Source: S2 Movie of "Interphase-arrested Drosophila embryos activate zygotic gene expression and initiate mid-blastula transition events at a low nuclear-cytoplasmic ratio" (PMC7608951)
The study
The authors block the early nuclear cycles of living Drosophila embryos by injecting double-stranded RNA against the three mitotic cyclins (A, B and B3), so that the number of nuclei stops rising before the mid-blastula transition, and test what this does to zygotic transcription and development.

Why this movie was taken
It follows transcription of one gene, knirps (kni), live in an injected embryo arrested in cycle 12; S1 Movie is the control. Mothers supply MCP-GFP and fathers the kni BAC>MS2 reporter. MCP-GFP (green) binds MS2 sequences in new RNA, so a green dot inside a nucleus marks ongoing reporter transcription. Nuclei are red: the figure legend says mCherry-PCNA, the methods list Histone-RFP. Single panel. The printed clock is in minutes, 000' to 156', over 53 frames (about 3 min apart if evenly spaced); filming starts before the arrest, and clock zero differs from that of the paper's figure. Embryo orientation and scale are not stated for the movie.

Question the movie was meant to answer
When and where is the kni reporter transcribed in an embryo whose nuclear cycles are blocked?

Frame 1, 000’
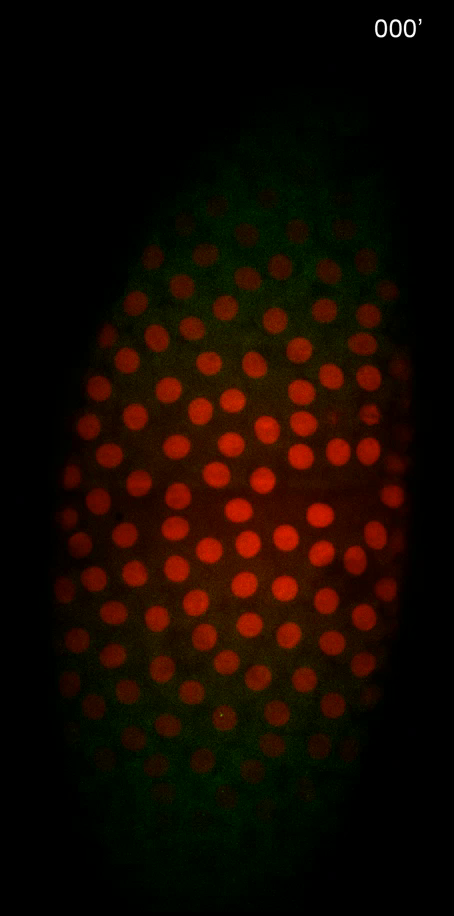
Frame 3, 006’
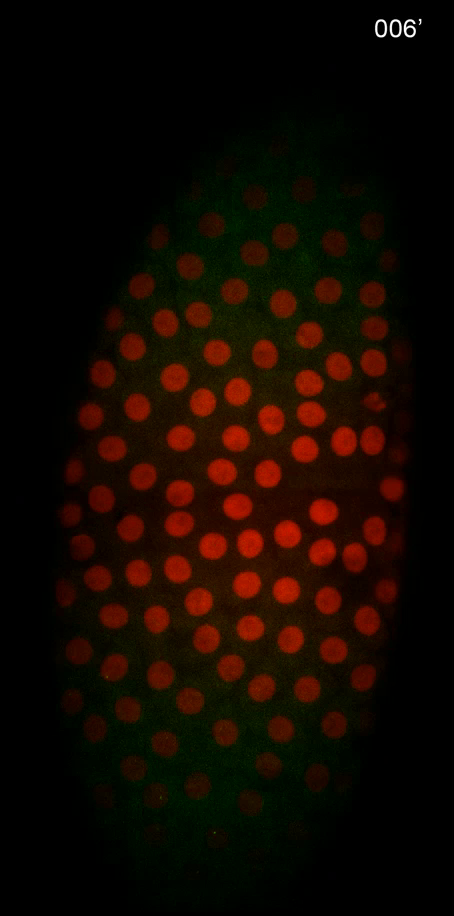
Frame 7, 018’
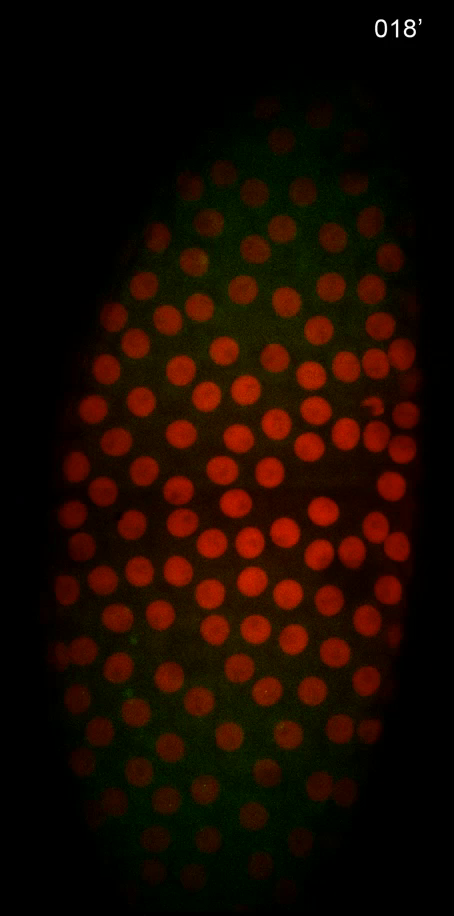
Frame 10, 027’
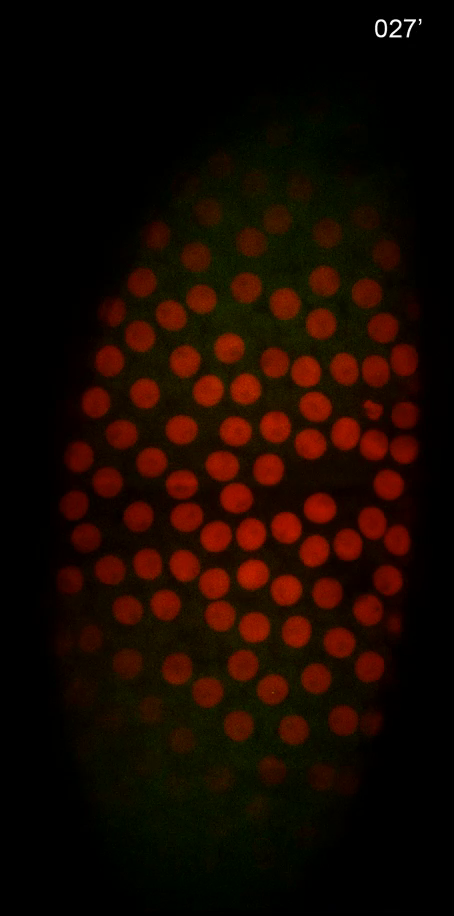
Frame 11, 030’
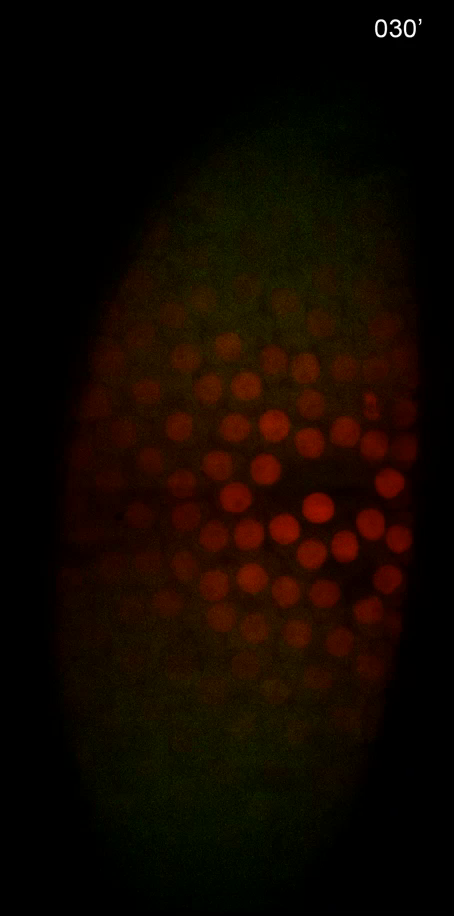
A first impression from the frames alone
A long interphase fails to establish kni, but the next one does so within minutes. During at least 27 minutes of interphase before the division, only a few loci fire, though some are sustained for 6 to 9 minutes. After mitosis, more than a dozen fire by 045' and about thirty by 051'. Short cycle length therefore cannot be the only brake on early kni. Absolute developmental age, activator supply, or something reset by mitosis or replication (chromatin opening, repressor dilution per nucleus) could be the gate. Because age and mitosis coincide here, the movie cannot separate them.

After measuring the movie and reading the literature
Long pause before division barely activates the gene
In one treated fly embryo, the knirps reporter lit up in only 4 of about 30 nuclei of its future band during at least 24-27 minutes before a division, then in 18 of 56 within 6-9 minutes after it; why is untested, and the treatment itself may have weakened the early phase.

First, what is missing. This is one embryo, its lengthened cycle has no replicate, and no film lengthens cycle 11 another way. The cause cannot be shown.

Early fly nuclei divide so fast that few genes have time to be transcribed. The source paper argues that this haste is the main brake. This movie contains an unplanned test: before arresting in cycle 12, the embryo spent at least 24-27 minutes in an interphase that normally lasts about 6.5.

The gene did not come on. Over frames 1-10 only 4 of about 30 nuclei in the future band ever showed a focus, 1-2 at a time, two of them for about 9 minutes. Nuclei then divided between about 27' and 39'. At 45' 18 of 56 band nuclei were active, at 51' 31 of 52 and at 57' 45 of 49. Poor detection does not explain this: foci copied from after the division into earlier frames were recovered 88-100% of the time, though quarter-strength foci only 11-78%. The interphase was truly long: nuclei swelled to 670 pixels against 297 at the end of control cycle 11, and the separately timed figure agrees with the clock.

What comes after the division is ordinary: control cycle 12 has 12 of 48 active at 8 minutes, not distinguishable from 18 of 56 (p=0.52). The odd part is the quiet long cycle. So time within interphase was not sufficient here. That much is seen.

Why is untested. Developmental progress, such as activator supply or chromatin opening, is a known kind of gate, and dim anterior foci appear about 15 minutes earlier relative to mitosis 11 than in the control, as an older embryo would predict. But three measurements oppose a pure age clock. At comparable or greater age this embryo has 1 of 31 active where the control has 12 of 48 (p=0.012). The band declines 76-78 minutes after mitosis 11 in the control and 79.5 here at two cut-offs, 64 and 73.5 at a third. And control cycle 11, younger, has 5 of 25 active.

The treatment may have damaged this interphase. Its activity is nominally below control cycle 11, not significantly (p=0.08); nuclear fragments are visible; and disturbed replication suppresses a similar reporter.

The paper already says kni is weak in interphase 11 and rises 6-8 minutes into interphase 12. What remains new is the count and the length of that interphase, with their bearing on the length model. The observation stands; the interpretation is partly supported.

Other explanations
1. Perturbed cycle 11 (about 35%): partial cyclin loss makes this interphase abnormal. For: about four times normal length; band activity (1/31, 2/30) lower than control cycle 11 (5/25), but not significantly (p=0.08 and 0.23); about 7 active nuclei in the Fig 5D cycle-11 still; fragmented and misshapen nuclei; blocking replication suppresses reporter transcription (PMC9667882). Against: smooth nuclear growth, one doubling, ordinary cycle 12 kinetics; arrested cycle 12 under the same treatment transcribes strongly.
2. Mitosis or doubled nuclear number as the trigger (about 15%). For: onset 6-9 min after re-formation; decline aligned to mitosis 11. Against: control cycle 11 and 12 also follow mitoses yet stay weak.
3. Focus/detection (about 5%): early band is dim, but recovery is 88-100%; a quarter-strength domain is not excluded.
4. Wrong early clock (about 5%): opposed by nuclear size and growth and by the Fig 5D timing, which matches.
5. Interphase length is the only brake: disfavoured by this embryo unless rival 1, 3 or 4 holds.

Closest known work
Nearest: PMC7608951 (source, opened at passages). Same movie; reports weak kni in interphase 11, onset 6-8 min into arrested cycle 12, and argues that cycle length gates transcription. Left as new: the count (4 of about 30 band nuclei over at least 24-27 min) and that a lengthened interphase 11 did not suffice in this embryo.
PMC5156528 (opened at passages): enhancer opening is timed independently of the nuclear ratio, promoter opening mostly by it, across cycles 11-13. A known gate beyond interphase length; no lengthened cycle 11 and no live kni in the passages read.
PMC9667882 (opened at passages): a hb reporter after mitosis needs DNA replication; blocking it delays and lowers expression. Supports rival 1; different gene and perturbation.
PMC13079308 (review, opened at passages): cites Syed et al. 2021 for effects of the nuclear ratio on cycle duration, activation kinetics and initiation probability; Syed itself not found or read.
PMC12678481 (opened at passages): H3.3 incorporation follows cell-cycle state rather than duration; an analogy only.

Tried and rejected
Hidden early domain: rejected for foci of post-division strength, open for quarter strength. Wrong clock or slow embryo: growth and Fig 5D timing argue against. Claim that the long cycle 11 is quieter than control cycle 11: dropped as a finding (p=0.08 and 0.23), kept as a hint. Pure age gate: weakened (1/31 against 12/48, p=0.012, and mitosis-aligned decline). Separating age from mitosis by later events: the two markers disagree, so no claim. My first decline times (72-75 min) were read from sparse frames; all frames give 76-79.5 min, or 64 and 73.5 at the highest cut-off, and no bleaching correction was made. Registration jumps at frames 14-15 judged spurious. The loose detector of a check gave 65 and 117 hits at frames 14-15, mostly false; replaced in a check. A check returned nothing and was split into checks.

